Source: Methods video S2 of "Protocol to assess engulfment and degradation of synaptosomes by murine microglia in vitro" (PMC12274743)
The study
A methods paper on measuring separately how cultured mouse microglia take up synaptosomes (isolated synaptic terminals) and how they process them afterwards, by confocal imaging of fixed or live cells.

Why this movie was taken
It is the live example of the degradation assay. Primary microglia from P2-P5 mouse pups (the protocol uses C57BL/6J; no genotype or drug is given for this movie) are incubated with labelled synaptosomes for 1 h, washed, given fresh glia-conditioned medium and then filmed. Green is pHrodo on the synaptosomes, a pH-sensitive dye that is brighter in acidic compartments such as lysosomes. Grey is presumably bright field, showing the cells. Single panel. The protocol recommends 10 µm stacks with 1 µm steps, and one frame per hour for at least 6 h; this file has 19 frames, so its actual interval is unsure. No clock is printed. Scale bar 50 µm.

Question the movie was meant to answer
What happens to the pHrodo signal in and around the microglia over time after the cargo is washed out, and does it differ between cells?

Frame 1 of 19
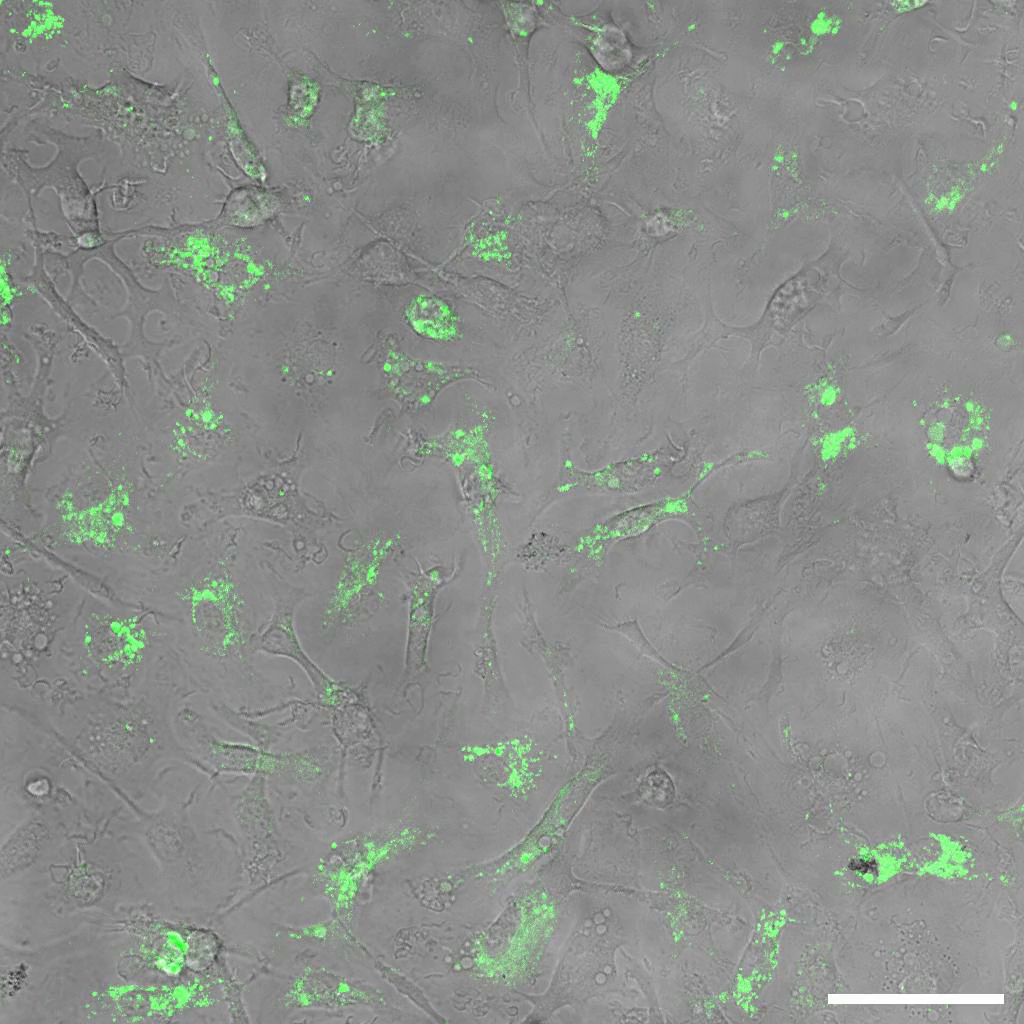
Primary microglia, the brain's resident phagocytes, have been given an hour to engulf synaptosomes, isolated nerve terminals that stand in for the synapses microglia can also engulf in the living brain. Normally the membrane closes around such cargo, the V-ATPase acidifies the new phagosome, and fusion with late endosomes and lysosomes delivers proteases and lipases that digest it. pHrodo brightens with acidity, so its signal reflects both how much labelled cargo a compartment holds and how acidic it is. With the free cargo washed out, the experiment can follow what cells do with the load they already carry, although new acidification could still raise the signal while digestion lowers it.

At the start, many cells already hold cargo in acidified compartments. pHrodo sits in discrete puncta within cell outlines, often crowded around a signal-poor area that is probably the nucleus, and a few cells also carry puncta along their processes. Little signal lies between cells, as expected after washing and with a dye that is dim at neutral pH. Loads differ greatly: some cells are packed with puncta and larger bright bodies, while neighbours have only a few or none. Several weakly labelled cells contain clear vacuoles, so not every vacuole holds acidified cargo. One frame cannot separate poor uptake from slow acidification or faster digestion.

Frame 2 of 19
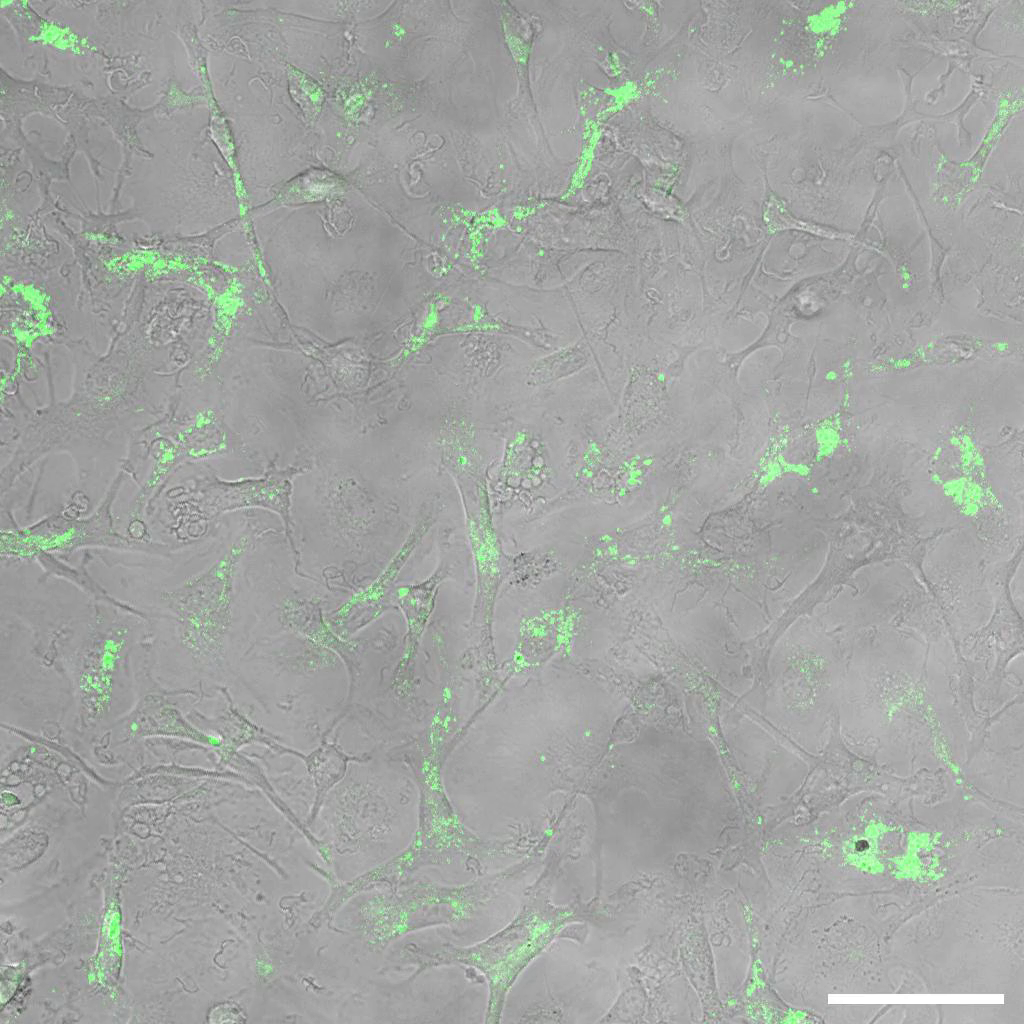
The microglia keep moving and reshaping while they carry their cargo. pHrodo stays in puncta inside cell outlines and shows no obvious population-wide drop, so much of the label is still in acidified compartments, and little has appeared between cells. Stable brightness does not mean digestion has stalled, because ongoing acidification could offset cargo loss and the brightest bodies may be saturated.

Where cells can be followed, the compartments move with the cell body. A slender cell near the upper left has lengthened, with puncta now strung along it, and what is probably the heavily loaded cell below it has stretched into an arc beside a vacuolated, nearly unlabelled cell. Actin probably drives the reshaping, while microtubule motors redistribute the phagolysosomes.

The heavily loaded cell or pair holding a dark inclusion stays packed, so unequal loads persist. Many other cells moved too far to match, so a dimmer spot may mean departure or a focus change, not degradation.

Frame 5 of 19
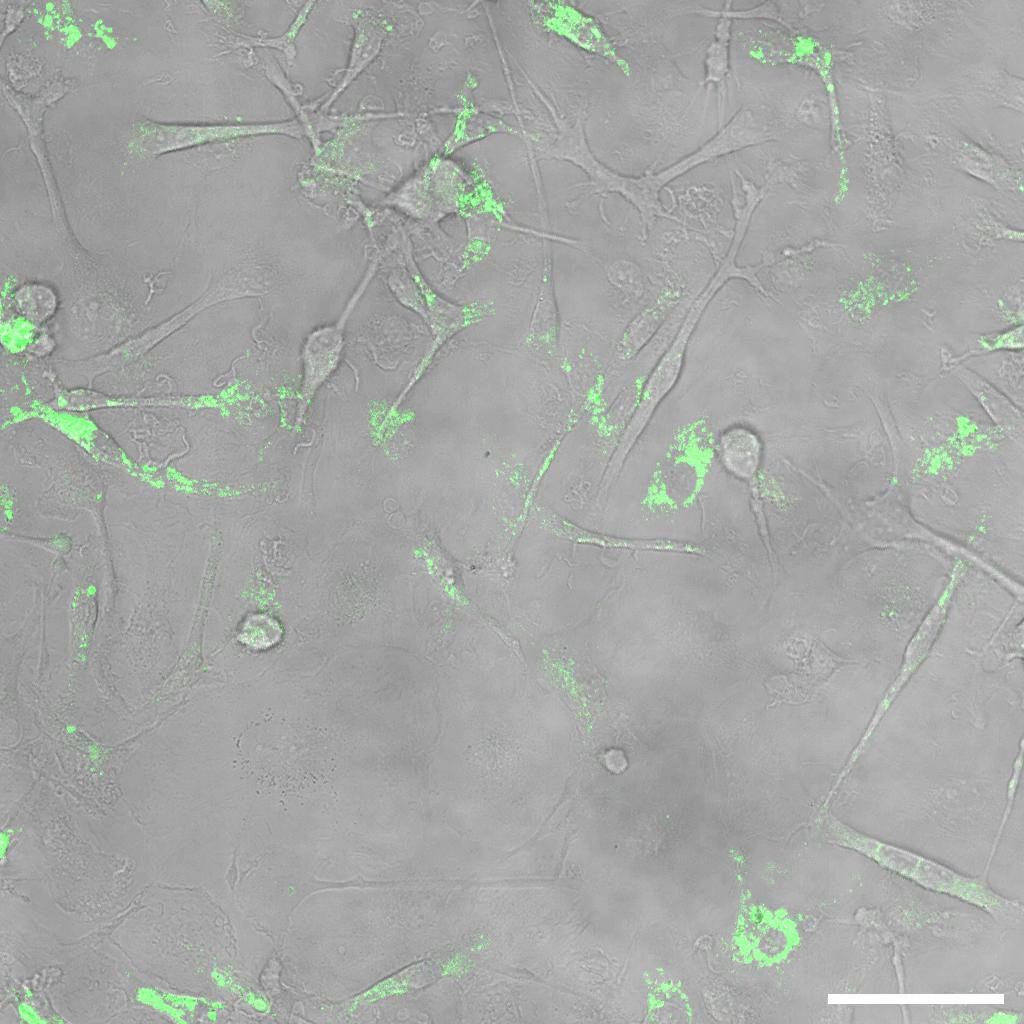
The microglia now show a first loss of label, while some cells keep a concentrated load. The pHrodo-covered area falls by roughly a quarter in this interval, yet the number of labelled patches hardly changes, so many cells seem to hold less acidified cargo rather than none. The loss is clear around the centre, and several long, spindle-shaped cells hold only fine, faint puncta. Digestion and clearance of labelled fragments could produce this, but so could dilution, weaker acidification, migration or a focus change; the dim cells cannot be traced back to bright ones.

The heavily loaded cell or pair is the best evidence against uniform loss. What is probably one of its cells, recognisable by its round inclusion, has crept inward along the lower part of the field with bright bodies packed around its nucleus. Its labelled area stays near 800 µm² in the last two frames, so it retains much acidified cargo. Near the left edge, another loaded cell stretches out with compartments strung along its length, fitting continued transport on microtubules.

A few weakly labelled cells have rounded up, which could mean loosened adhesion, division or stress.

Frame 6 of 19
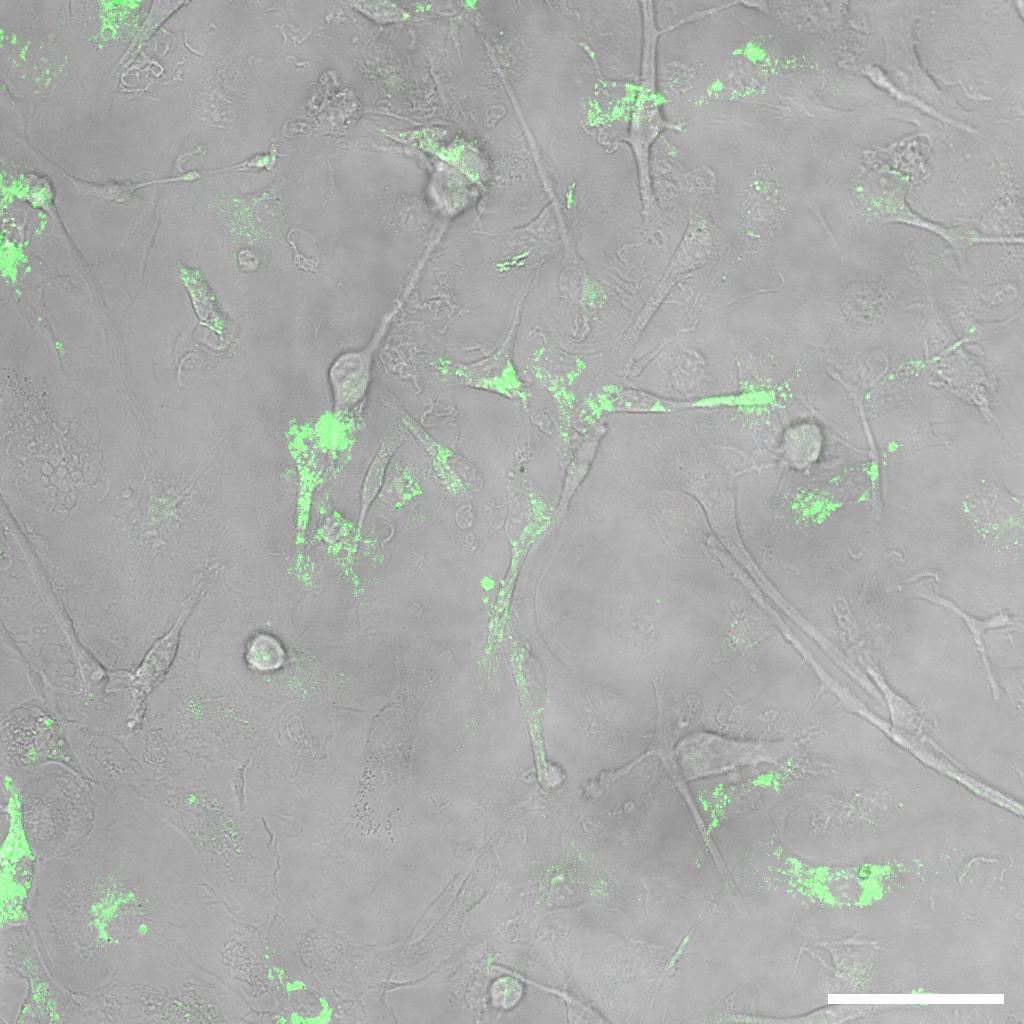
The microglia are rearranging faster than their load visibly changes. The strongly labelled, elongated cells near the left edge have left their previous positions, and a packed cell now lies against the teardrop-shaped cell. It may be one of them, but the jump is too large to match. Actin-driven migration probably carries the filled phagolysosomes along, since pHrodo still outlines cell bodies and processes, with little between cells.

The teardrop-shaped cell can be followed by its long process: it has shifted only slightly and stays nearly unlabelled even beside that packed neighbour, so contact has not visibly shared acidified cargo. What is probably the same rounded cell at lower left also persists with little label, which makes a brief mitotic rounding less likely if frames are about an hour apart.

Puncta-bearing cells now lie through the centre, extending into its lower part, so my earlier reading of thinning there as possible digestion is weakened; cell traffic explains at least some of it.

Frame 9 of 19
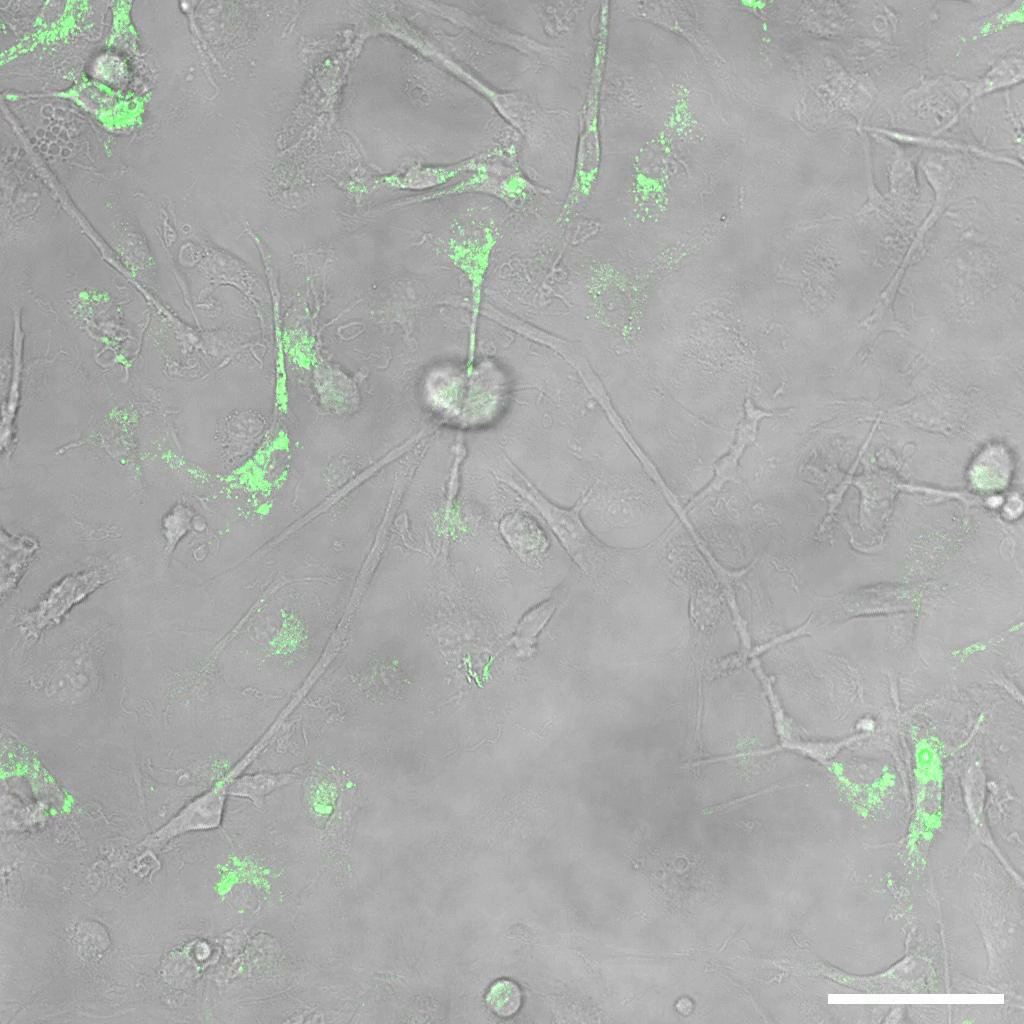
The microglia lose a large part of their visible load in this interval. After several steady frames, the field's pHrodo signal drops by about two fifths between frames 7 and 8 and recovers only slightly, and labelled patches fall from about 30 to about 20. The cells stay similarly sharp in transmitted light, so a large focus change is unlikely. Digestion fits this loss, but packed cells also leave the upper left, and departures can explain part of it. The loss is uneven: a packed cell at lower right keeps its round inclusion and bright compartments while the rest of the field dims.

Cells also gather around raised, rounded bodies. In the upper centre, packed cells lie against a rounded mass, and now a loaded cell reaches a thin process, filled with pHrodo puncta, onto a rounded pair. This may be probing of a stressed or loosely attached cell, or simple clustering; no engulfment is visible.

A rounded cell at lower left becomes lobed, then small and refractile, and is no longer seen. This fits death followed by detachment or clearance, though it moves too far between frames to follow surely. What is probably the isolated round cell on the right drifts outward with small spheres beside it and faint pHrodo; these could be blebs or debris.

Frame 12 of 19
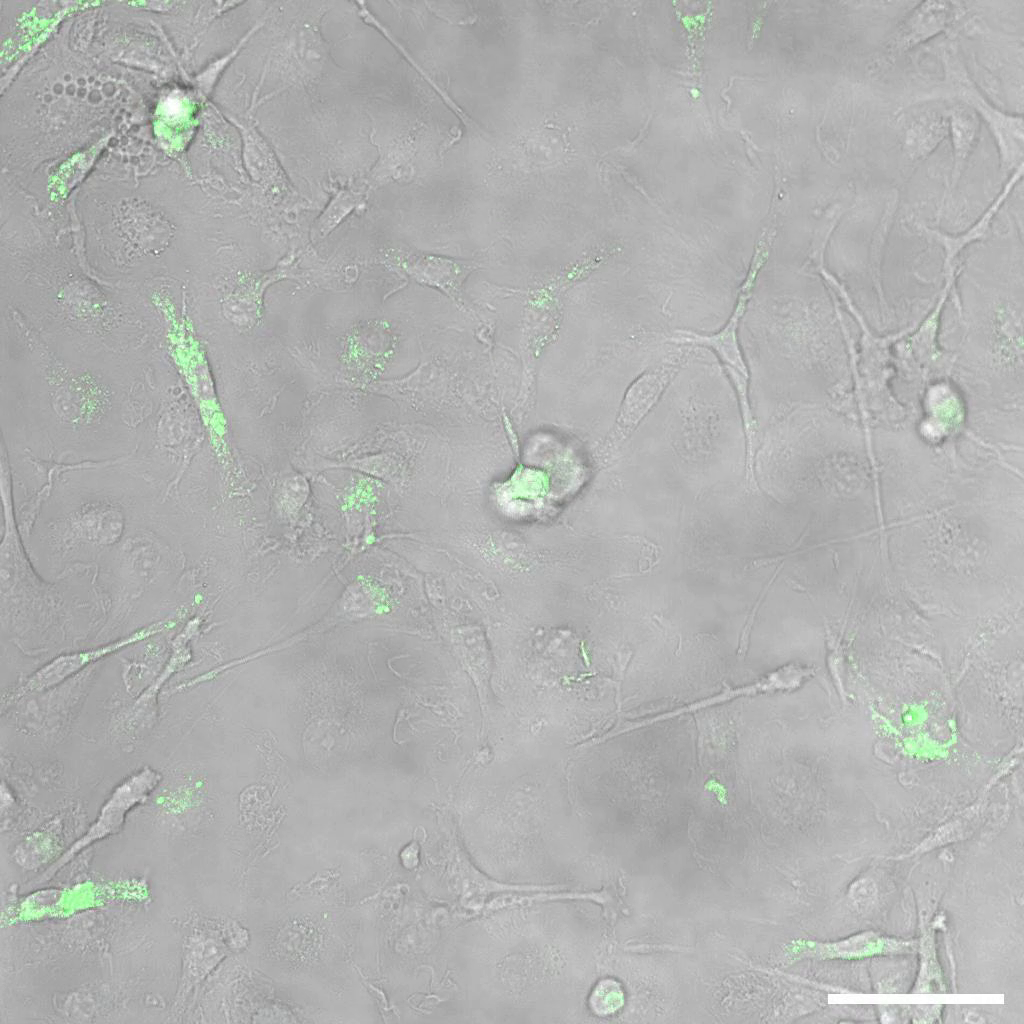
The microglia's acidified load keeps thinning overall while a few cells hold on to theirs. The field's pHrodo signal fluctuates as packed cells come and go, then ends at roughly a third to a half of its starting level, the range depending on how the brightening background is treated. The packed cell with the round inclusion, near the right, has lost only about a fifth of its signal since frame 7, while the rest of the field has lost about half. This makes a real difference in clearance between cells likely, although its compartments are partly saturated and other cells enter and leave.

Loaded cells press against rounded ones. At upper left, a compact, raised, pHrodo-filled cell sits against a bright, nearly unlabelled body that stays visible outside the label, so contact is clear but wrapping is not shown. At the central cluster, labelled cells come and go, and by the end strong signal sits on one lobe with a thin labelled process extending from it. This fits clearance of dying cells, but a cell lying over the cluster would look the same. The cluster's persistence makes late division less likely than I suggested.

The round cell on the right keeps its spheres and faint pHrodo without breaking up. Below the cluster, rod-shaped bodies roughly 10-15 µm long stay together beside one slow-moving, granular cell. Their sharp, refractile outlines suggest rigid inclusions or crystals more than tubular lysosomes, and their signal may not be cargo.

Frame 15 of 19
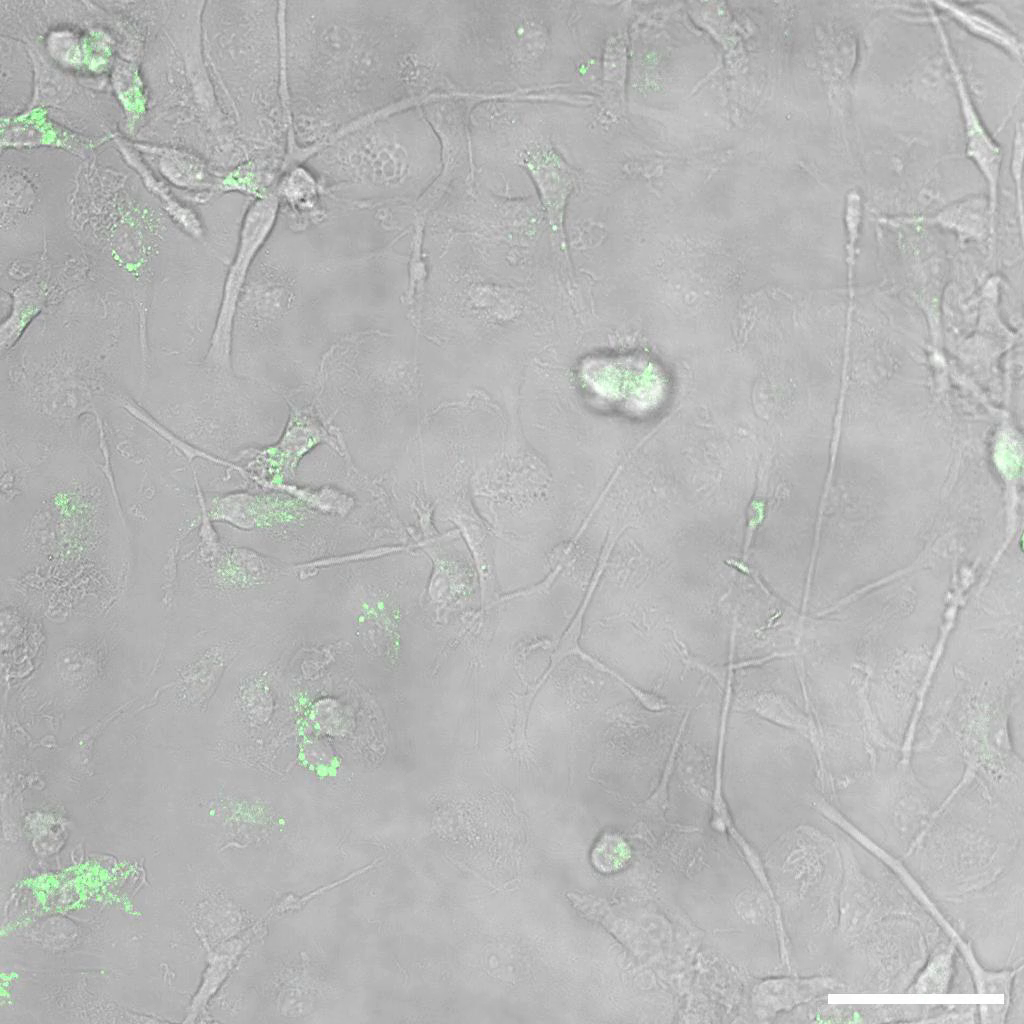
The microglia continue to lose visible acidified cargo, and by frame 15 the field holds about a third or less of its starting pHrodo signal. Migration explains part of this: the packed cell with the round inclusion reaches the right edge with its pHrodo still strong, then is no longer seen, so the poorly labelled area it leaves is not evidence of digestion. But most of the many cells still in the field now show only fine, sparse puncta, which fits gradual clearance. At lower left, what is probably the same packed cell changes from a rod to a broad, ruffled form and keeps much of its acidified cargo, so the remaining label is concentrated in few cells.

The central cluster compacts into two raised lobes. Its dense pHrodo patch gives way to finer puncta over both, perhaps because a loaded cell spread, its compartments dispersed, or focus changed; signal transfer between lobes is not shown.

At upper left, a bright, nearly unlabelled body sits beside a rounded cell ringed with pHrodo, so the two remain separate cells or bodies in contact. The right-hand round cell persists as an oval joined to a thin process, with a bright sphere beside it in only one of these frames. Its persistence and process weaken the case for death, though the sphere keeps blebbing possible.

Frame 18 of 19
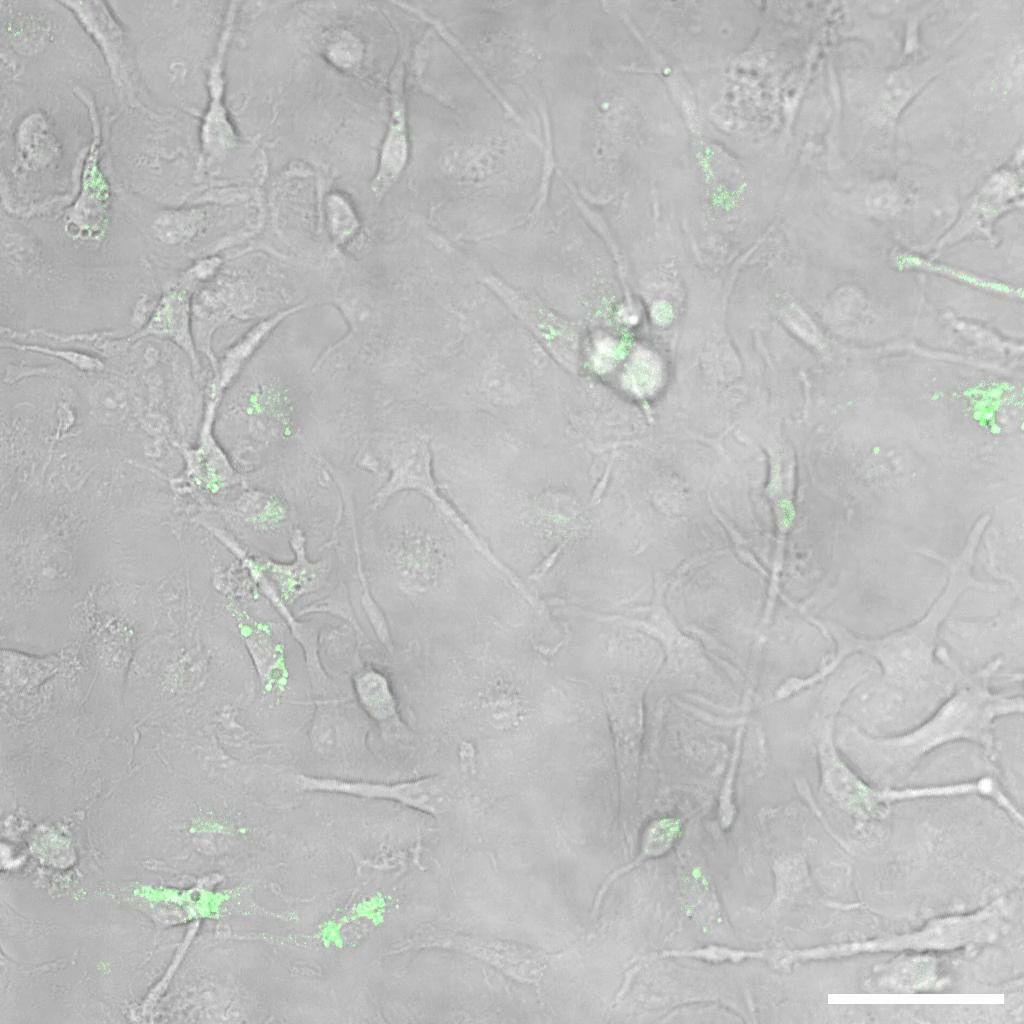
The microglia now carry acidified cargo mainly in a few packed cells, while most others have only sparse puncta. The field's total stays at roughly a third or less of its start, and its small rises and falls follow individual packed cells. Near the right edge, one such cell enters view with pHrodo ringing its probable nucleus, then stretches and pulls its puncta into a tight cluster partly cut off by the edge. A round body among its compartments suggests it may be the cell that left. At lower left, two neighbouring packed cells move from about 50 to about 110 µm apart and then remain well separated, both still labelled.

The small round cell at lower centre can be followed: it regains a tapered body and a thin process, with pHrodo near one pole. Rounding was therefore reversible here, which argues against terminal death. The right-hand round cell carries a sphere again, but also has processes.

The central cluster resolves into unequal lobes with smaller spheres, possibly blebs or arriving rounded cells. A labelled, elongated cell now abuts it and puncta cross between lobes, which could reflect corpse clearance, though enclosure is unproven. The spindle cell to its right keeps one compact pHrodo-rich patch, so even some lightly loaded cells have not cleared everything.

